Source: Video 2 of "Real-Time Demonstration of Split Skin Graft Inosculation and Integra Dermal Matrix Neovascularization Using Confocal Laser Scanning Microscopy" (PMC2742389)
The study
The authors use a noninvasive reflectance confocal laser microscope (Vivascope 1500) on the skin of a living patient, a 38-year-old man with major burns, to compare normal skin, a split skin graft and Integra, a collagen-based dermal template that contains no vessels or cells when applied.

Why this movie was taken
It is the Integra recording, made on day 23 after the template was placed on a debrided burn wound. No dye or label is used: an 830 nm laser is reflected by the tissue, and structures with a higher refractive index than their surroundings look bright. It is a single greyscale panel, a horizontal optical section parallel to the surface. The printed bar gives laser power (about 15.5 mW), relative depth (about 540-550 µm, hard to read) and stage position; there is no clock or scale bar. The paper gives a 500 × 500 µm field per image and video at 15 to 25 frames per second in general; the values for this file are not stated. Erythrocytes are given as 6-8 µm and leucocytes as 12-15 µm.

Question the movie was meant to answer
Is there any movement within the matrix at this stage, and if so where, along what paths, and with what character?

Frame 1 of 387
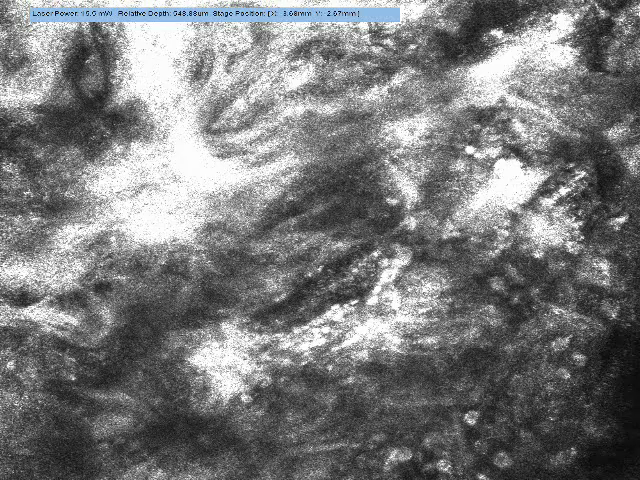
The system is a wound bed rebuilding a dermis inside Integra, a porous collagen scaffold that had no cells or vessels of its own when it was applied. In other studies of this template, leucocytes and fibroblasts invade the pores from the wound bed, endothelial cells follow, and perfused vessels usually form over two to four weeks. Day 23 falls within that window, and the recording asks whether anything already moves through the matrix, and whether it follows vessel-like paths or wanders through pores.

The matrix is now dense and uneven. Collagen reflects strongly as sheets and wavy, roughly parallel bundles, probably template strands mixed with new host collagen, which reflectance cannot separate. Weakly reflecting clefts run between them and could be pores, fluid spaces or vessel lumens. One oblique cleft near the centre is elongated and lined along one side by small bright grains, which makes it a candidate channel, though the grains could be blood cells or fixed matrix.

The template no longer looks cell-free: scattered round bodies, mostly away from the thick bundles, are roughly leucocyte-sized by the stated field width, so they are probably inflammatory cells. A single frame cannot show flow; only repeated displacement along one path, with the surrounding collagen still, would establish it.

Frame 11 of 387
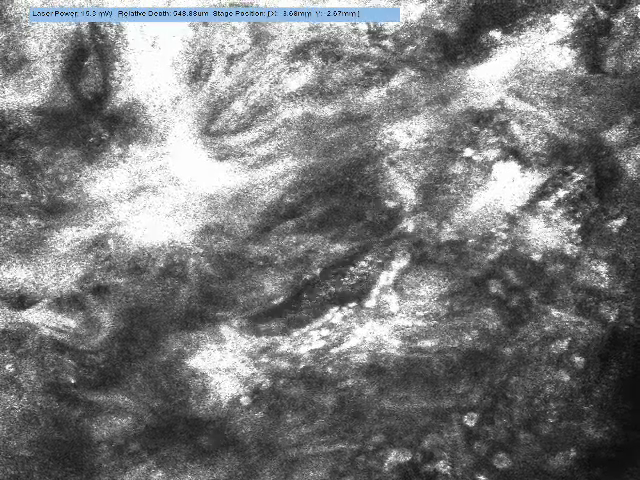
The central cleft now behaves more like a fluid-filled channel than a gap in fixed matrix. Small bright grains inside it are arranged differently from one frame to the next, while the coarser row along its lower wall keeps its place and the collagen around it holds its pattern, apart from a slight shift of the whole field. Movement confined to the lumen is what blood cells passing through a perfused vessel would produce, and at the paper's general frame rate this interval lasts under a second, too short for crawling cells to rearrange that much. Flow is therefore the probable explanation, but no single grain can be followed, so direction and speed remain open, and speckle may add to the change.

This separates the grains of the first note: those along the lower wall are probably fixed matrix or adherent cells, those inside probably mobile. The leucocyte-sized bodies elsewhere stay put, consistent with cells lodged in the tissue.

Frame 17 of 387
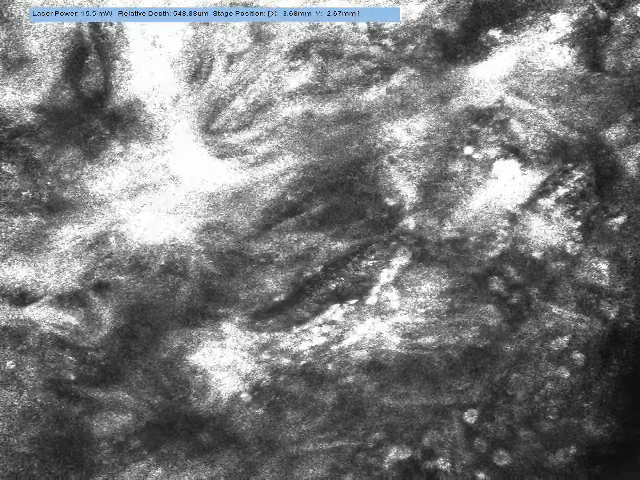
The channel's contents turn over again while its walls stay put, which strengthens the case for a perfused lumen. The bright grains clustered toward its upper end become finer and more dispersed, then a new set of bright flecks appears along its middle and upper part. The coarse row on the lower wall and the round bodies in the surrounding tissue keep their places, apart from a slight shift of the whole field. Crawling leucocytes, which move micrometres per minute in other tissues, could not do this; suspended erythrocytes carried by plasma could, the flecks probably being glints from them.

By the stated field width the lumen is roughly 30-40 µm across, wider than a capillary and closer to a venule or an immature, dilated vessel. A weakly reflecting strip along its upper wall stays nearly free of grains, perhaps a plasma layer or the vessel wall.

Because each image is held for about three frames, the grains are replaced between real updates, so flow direction and speed remain unresolved.

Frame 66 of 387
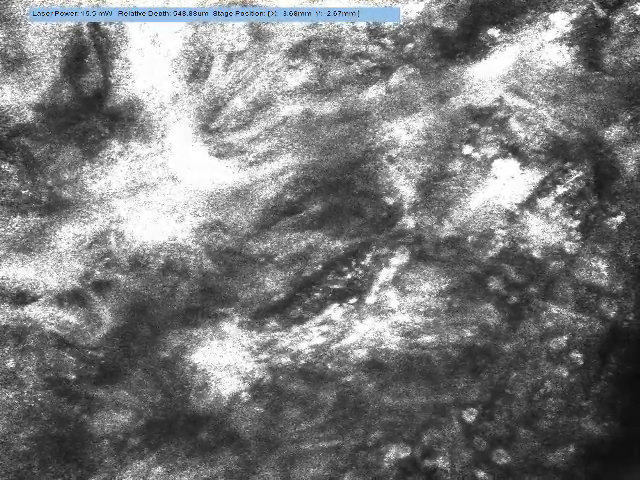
The channel keeps carrying moving particles, so this looks like sustained perfusion rather than a brief disturbance. Throughout the interval, about two to three seconds at the paper's general frame rate, the grains in the lumen are repeatedly replaced, and the current frame shows larger, brighter flecks in its middle. The lumen neither empties nor clogs, as expected if erythrocytes enter and leave continuously. Fluid stirred back and forth in a closed pore by the pulse remains possible, because no grain can be followed along the channel.

The coarse row on the lower wall and the surrounding round bodies hold their places, supporting their reading as fixed or lodged. The weakly reflecting strip along the upper wall also persists, so it is a stable feature of the channel.

Grains stay sparser in the tapered lower end, probably because the vessel slants out of the optical section there. A smaller oblique cleft beside the bright collagen mass keeps its row of streaks, which change no more than the surrounding tissue. They are probably fixed fibres, so this cleft gives no sign of a second vessel.

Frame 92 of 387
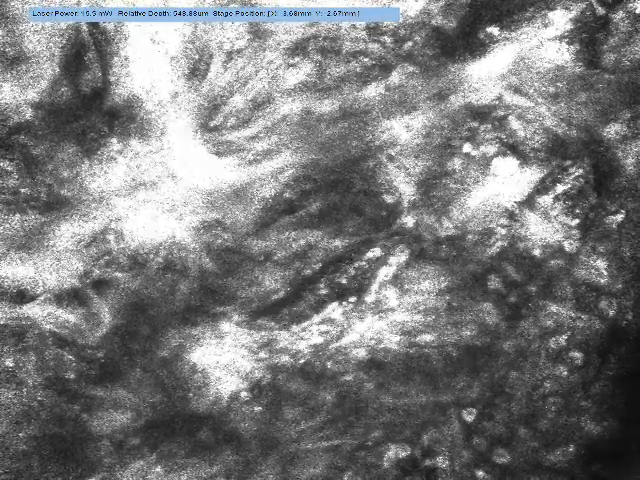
The channel stays perfused, and the character of what it carries varies within this short interval, about one to two seconds at the paper's general frame rate. The grains in the lumen first become finer and fainter, then return as larger, separate bright bodies, most distinct now. Erythrocytes arriving in uneven groups could produce this, as could flow that slows with the pulse and lets the scan resolve each cell more sharply; the frames cannot separate the two.

A bright body at the upper end is roughly 12-14 µm long by the stated field width, so it could be a leucocyte or a few clumped erythrocytes. A similar glint appears near that spot shortly before, so it may be one lingering cell, or successive cells lighting up where the vessel crosses the optical section.

The walls, the coarse lower row and the lodged round cells hold their places, so movement remains confined to the lumen. Direction is still unresolved.

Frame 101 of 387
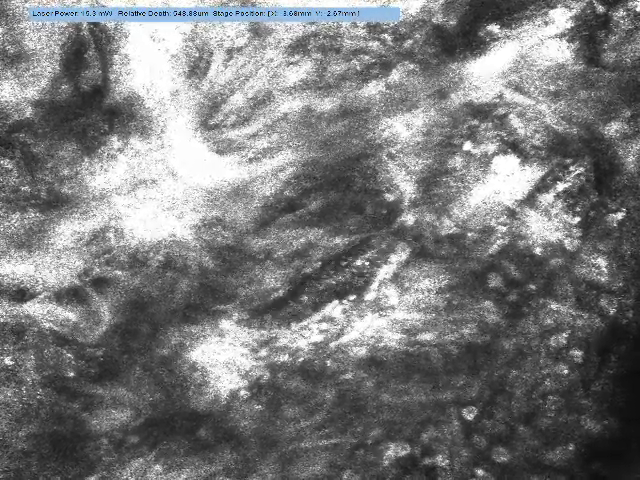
The vessel keeps exchanging its blood cells within about half a second at the paper's general frame rate. The leucocyte-sized body at the upper end is gone by the next image update. Smaller flecks then fill the middle of the lumen, a compact body roughly 10 µm across appears briefly slightly farther down, and the current contents are fine grains. The earlier idea of one lingering cell now looks less likely, because the body vanishes while the lower wall row beside it stays. Successive cells or small erythrocyte clumps crossing the thin optical section fit better.

If the first body left along the channel, it covered at least its own length between two images, about 0.13-0.2 s apart, so roughly 60-100 µm/s or more. That is plausible for venular flow and far beyond crawling, but it may instead have slipped out of the section. The second body could be the same cell, but the updates between them show no continuous path, so direction remains unknown.

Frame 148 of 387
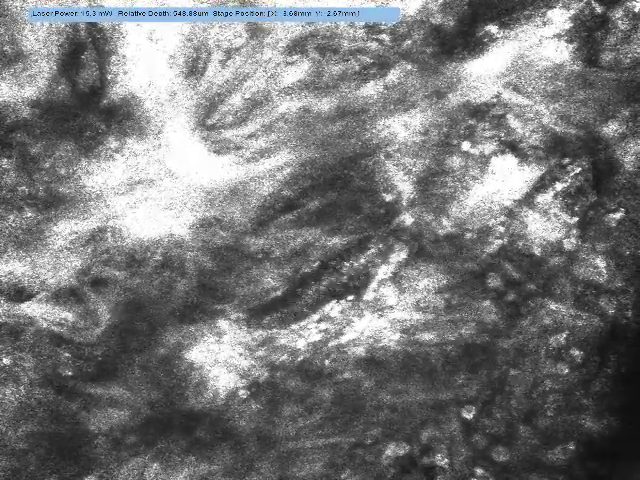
The vessel is still carrying cells, and its average filling hardly changes over this interval of about two to three seconds at the paper's general frame rate. Grains spread along the lumen and gather as bright flecks in its upper half. Compact bright bodies then appear in the middle of the lumen, near the lower wall and at the upper wall, each gone by the next image. By the current frame short bright flecks again lie in the upper half. The mean reflectance of the lumen stays within a few per cent throughout, so what varies is which cells happen to glint in the thin section, rather than the amount of blood. This fits a steady stream of erythrocytes with an occasional larger cell or clump.

The successive compact bodies could be one cell or several, and they form no continuous path, so they do not settle direction.

The thick collagen bundles change only by speckle and a slight shift of the whole field, and the lodged round cells keep their places. Clear movement is therefore still confined to the vessel, with no sign of cells streaming through the open matrix.

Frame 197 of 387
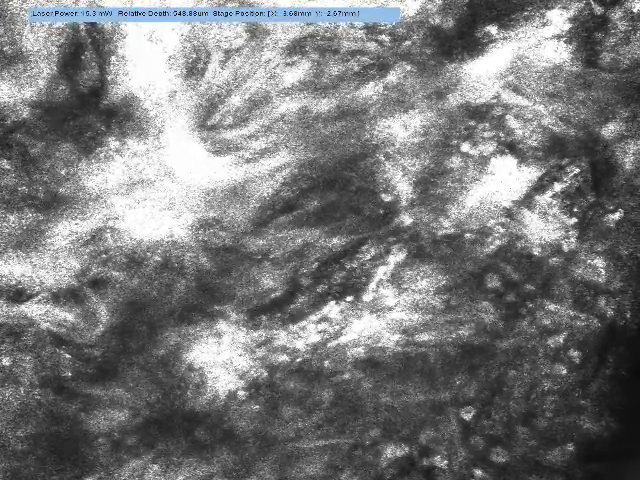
The vessel now shows two kinds of movement: a fast stream that renews itself between images, and one dim body that stays against the upper wall and creeps along it. From about frame 182 this body can be found in successive images at the inner edge of the weakly reflecting strip, and by the current frame it has moved roughly 8-10 µm toward the upper end of the channel. This is about 10-16 µm/s at the paper's general frame rate, while the grains beside it are replaced completely from one image to the next. A leucocyte rolling on the endothelium would move this way. In inflamed human oral mucosa, slowly rolling leucocytes average about 11 µm/s (PMC10587353). A clump of other cells brushing the wall is possible. Rolling cells are driven by the blood, so flow probably runs toward the upper end, though one short path is weak evidence.

In the core of the lumen, grains, short streaks and rounded bodies of about 5-8 µm, which fits single erythrocytes, alternate over these two to three seconds without a clear change in average filling.

The body indents the strip, which favours a cell-poor plasma layer over solid wall. The coarse lower row, the collagen and the lodged round cells hold their places.

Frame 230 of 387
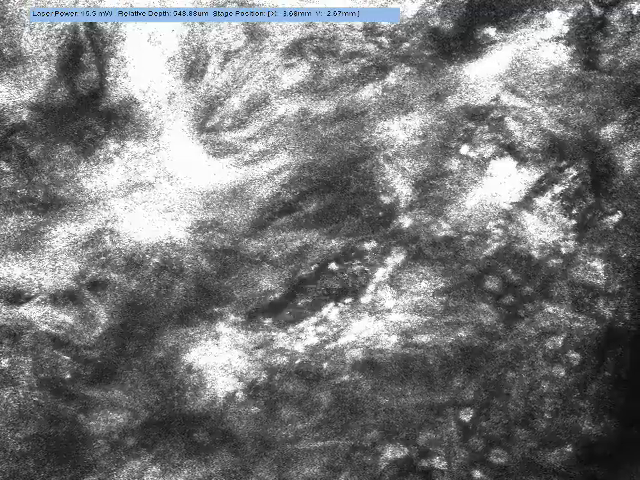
The wall-hugging cell keeps creeping toward the upper end, which makes leucocyte rolling in a perfused vessel the best reading and gives the flow a probable direction. It stays at the upper wall in every image from the last note until about frame 225 and travels another 23-28 µm, so its whole followed path is about 31-36 µm. It moves somewhat faster than before, and its mean speed over the path is about 11-22 µm/s at the paper's general frame rate. Rolling cells are pushed by the blood, so blood probably runs toward the upper end. The drift is steady and one-way, which fits poorly with fluid stirred back and forth in a closed pore.

The stream beside it is much faster, since its grains are replaced at every image. A compact bright body about 10-12 µm across appears mid-lumen next to the creeping cell and is gone at the next sample, while the creeping cell stays. Contact with the wall therefore probably sets the slow pace.

The cell moves inside the weakly reflecting strip, so at least here the strip belongs to the lumen as a cell-poor layer. In the current frame bright bodies lie along the upper wall, one of them where the creeping cell was last seen, and they may or may not include it. The lower row, the collagen and the lodged round cells stay in place.

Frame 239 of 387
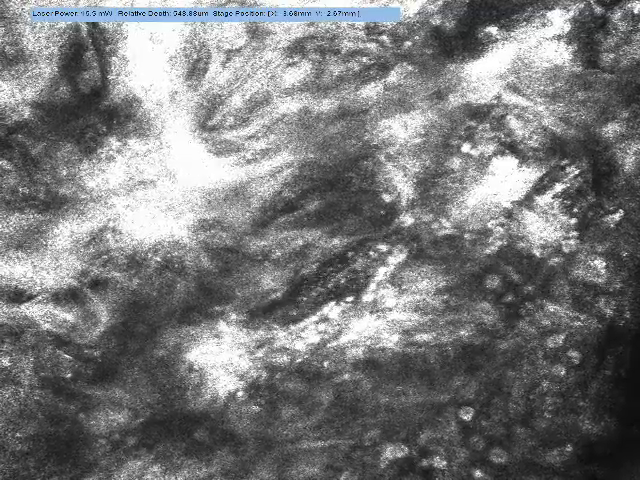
The vessel exchanges its blood cells again within roughly half a second (at the paper's general frame rate), and the leucocyte that had rolled along the upper wall can no longer be found. The bright bodies along that wall are gone at the next image update, and the weakly reflecting strip there is clear again. A firmly adherent cell would have stayed, so the rolling cell either let go and was carried off by the stream or slipped out of the optical section. The other bodies were probably free cells passing close to the wall. The clear strip again behaves as a cell-poor layer of plasma that cells enter and leave.

A cluster of bright bodies, about 12-20 µm across by the stated field width, then appears in the upper half of the lumen. It is replaced by scattered grains and finally by fine grains spread along the channel, while the average filling of the lumen stays the same. The cluster is probably several erythrocytes travelling close together, either carried on or dispersing.

The collagen, lower wall row and lodged round cells stay put. The fast cells cannot be matched across images, so the speed of the main stream remains unresolved.

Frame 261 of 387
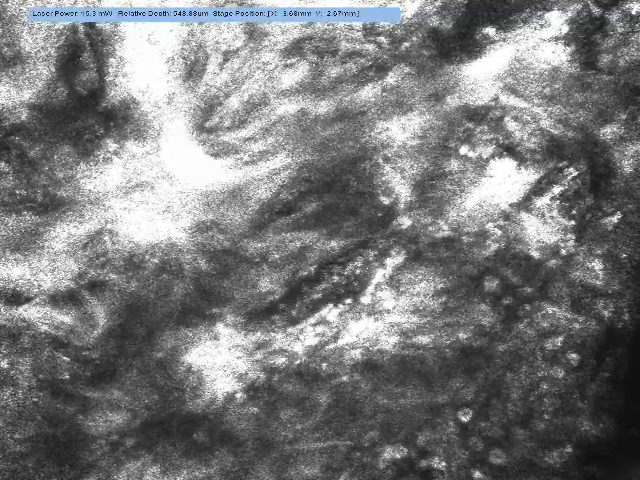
The vessel keeps renewing its blood cells over about one to one and a half seconds (at the paper's general frame rate), and larger bodies pass among them. Fine grains give way to a few bright flecks, then to short streaks. Next, a bright body about 10-12 µm across appears mid-lumen, with a smaller one near the lower wall. By size the larger could be a small leucocyte or a few erythrocytes together. It is gone at the next sample, so unlike the earlier rolling cell it was carried by the stream, unless it slipped out of the optical section.

Separate rounded bodies, mostly erythrocyte-sized, then lie in both the upper part and the lower third of the lumen before dense grains fill it again. The lower part is therefore at least partly within the section, so its earlier sparseness was probably not due only to the vessel slanting away. The average filling of the lumen shows no trend, as expected from a steady stream sampled in a thin section.

The collagen, the lower wall row and the lodged round cells stay in place. These passing cells leave no path that could be followed, so they neither support nor weaken the flow direction suggested by the rolling cell.

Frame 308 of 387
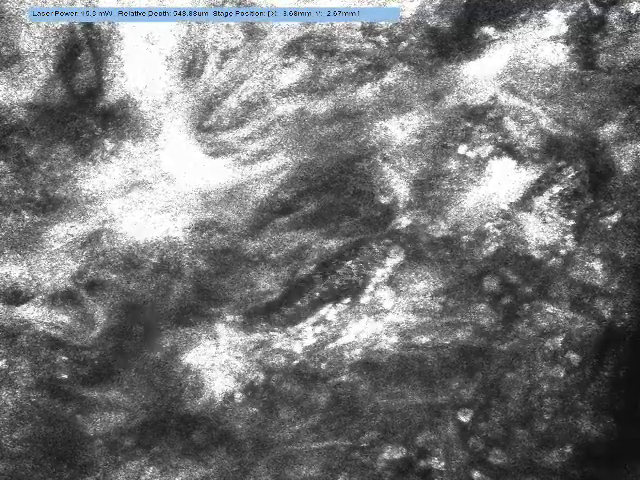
The vessel stays perfused, and its grains continue to be replaced from image to image over about two to three seconds (at the paper's general frame rate). Dense grains first become finer. Brighter flecks then gather in the upper half, spread along the lumen and appear as short streaks, before the load thins to fine grains with a few flecks in the upper and middle lumen. The mean reflectance of the lumen falls by only about 6%, so at most slightly fewer erythrocytes are in the section at the end.

Even this small thinning needs caution: the streaks in the smaller cleft beside the bright collagen mass also soften, and some neighbouring collagen changes its texture, so the section may have shifted slightly in depth. Those streaks kept much the same arrangement until then, which supports fixed fibres rather than a second vessel.

No cell creeps along either wall in this interval, so wall contact of the kind seen earlier is occasional. The thick collagen changes only by speckle and slight displacement, and the lower wall row and lodged round cells stay put. Clear movement remains confined to the one vessel.

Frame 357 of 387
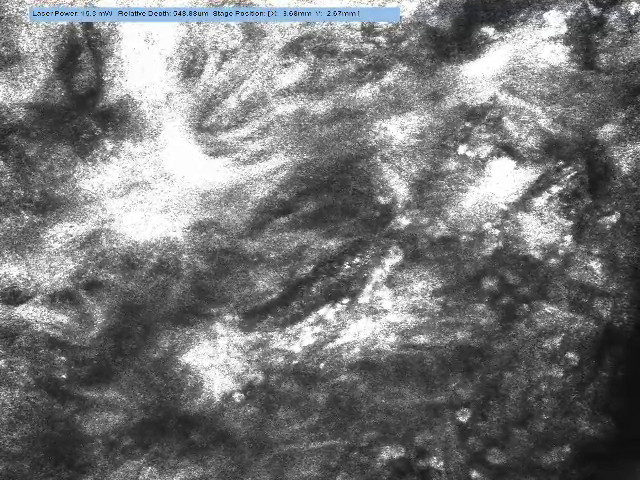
The vessel stays perfused, and near the end of this interval of about two to three seconds (at the paper's general frame rate) a second cell begins to creep, this time along the lower wall. A dim body first appears there at about frame 344 and stays in every following image, moving only about 4 µm toward the upper end by the current frame, roughly 4-8 µm/s. That pace and position fit a leucocyte just starting to roll, and its direction matches that of the earlier cell on the opposite wall.

The main stream stays fast. Bright flecks spread along the lumen, fade to finer streaks, then reappear mainly near its upper end. Bright bodies about 10 µm across follow, first mid-lumen and then at the upper wall, each gone by the next sample, so these were probably free cells. They could be small leucocytes or a few clumped erythrocytes.

Short streaks in the lumen lie oblique to the vessel axis, but the lodged round cells are drawn out in the same direction by a similar amount. The shape is therefore probably set by the image format and says nothing about flow. The smaller cleft beside the bright collagen mass keeps its parallel streaks, which supports fixed fibres. The lower wall row and lodged round cells stay put.

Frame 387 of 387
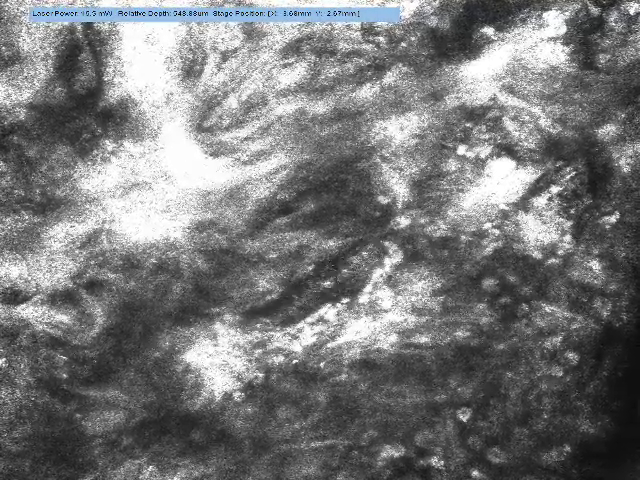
The vessel is still perfused when the recording ends, and the cell on the lower wall now rolls away toward the upper end. It stays against the narrowing wall until about frame 385, covers roughly another 32-39 µm, and speeds up to about 20-40 µm/s at the paper's general frame rate. Slow creeping followed by faster travel fits a leucocyte whose hold on the endothelium loosens. Both wall-bound cells of the recording moved the same way on opposite walls, so blood probably flows toward the upper end.

The main stream remains faster. A bright body about 9-11 µm across, either a small leucocyte or clumped erythrocytes, appears in the upper half and is gone at the next sample. Fine grains and bright flecks follow, ending in a few short streaks mid-lumen, while the strip along the upper wall stays clear.

The lower wall row, collagen and lodged round cells have kept their places throughout. Sustained turnover plus one-way rolling makes a connected, perfused vessel by far the best explanation and stirring in a closed pore very unlikely. At day 23 this part of the matrix therefore probably receives blood, with oxygen and nutrients, and its endothelium probably already holds leucocytes briefly. The speed of the main stream and any slow crawling in the tissue remain beyond this recording.

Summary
Integra starts as a collagen scaffold without vessels. By day 23 this patch contains dense collagen, leucocyte-sized round bodies lodged in the tissue, and one oblique channel about 30-40 µm wide that behaves like a perfused vessel. The recording probably lasts about 15-26 s, at the paper's general frame rate.

From frame 11 (under 1 s) to frame 387, bright grains in the lumen are replaced at every new image while its walls stay put, as expected if erythrocytes pass through in plasma. The number of visible glints varies from image to image, but the mean reflectance of the lumen varies by only about 4%, so the stream looks steady. Larger bodies of about 8-14 µm appear briefly, perhaps leucocytes or clumped erythrocytes. Two dim bodies behave differently and creep along the walls toward the upper end: one on the upper wall (frames 182-225, about 7-15 s) and one on the lower wall (frames 344-385, about 14-26 s). They are probably rolling leucocytes. The surrounding matrix only drifts slightly as a whole. Such perfusion would bring oxygen and nutrients to cells that have moved in, although delivery was not measured.

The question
Yes: movement is present, and it is clear in only one place, the central oblique channel. Compare its changing contents in frames 1, 66, 197, 261 and 387 with the stable row along its lower wall. It has two characters. The core is a fast, sustained stream of small bodies whose pattern is renewed within about 0.13-0.2 s, so none can be followed. Along the walls, two bodies moved steadily over about 31-36 µm and 41-50 µm, at mean speeds of about 11-22 and 15-30 µm/s. In human oral mucosa, rolling leucocytes average about 58 µm/s in healthy tissue and 11 µm/s when rolling slowly in inflamed tissue (PMC10587353). Rolling cells are driven by the blood, so flow probably runs toward the upper end. One-way movement inside a fixed channel favours blood flow in a vessel over wandering through open pores and makes stirring in a closed pore very unlikely. The speed of the core stream and the path beyond the channel are unresolved, and slow crawling in the matrix would be missed.

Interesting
1. Two cells probably roll on the endothelium, one on each wall. This suggests that the new vessel has an adhesive, perhaps inflamed endothelium and works like a venule. I am sure of the slow one-way paths, and moderately sure that they are leucocytes, because no label identifies them and other cells or clumps could brush the wall. A longer recording counting rolling cells, with a biopsy stained for CD31, E-selectin and P-selectin, would test this.

2. A weakly reflecting strip persists along the upper wall. In its middle part it belongs to the lumen, because bodies enter it and the first rolling cell travels through it, so it is probably a cell-poor plasma layer. Toward the upper end nothing moves in it, so there it could be wall cut obliquely. A depth stack and faster line scans would distinguish these.

3. Coarse bright bodies line the lower wall, and round bodies lie lodged in the matrix. They could be perivascular or inflammatory cells, or, along the wall, collagen. Their stability over seconds is clear, but their identity is not. Time-lapse over minutes to hours would reveal crawling, and a matched biopsy stained for CD45, CD31 and α-smooth muscle actin would identify them.

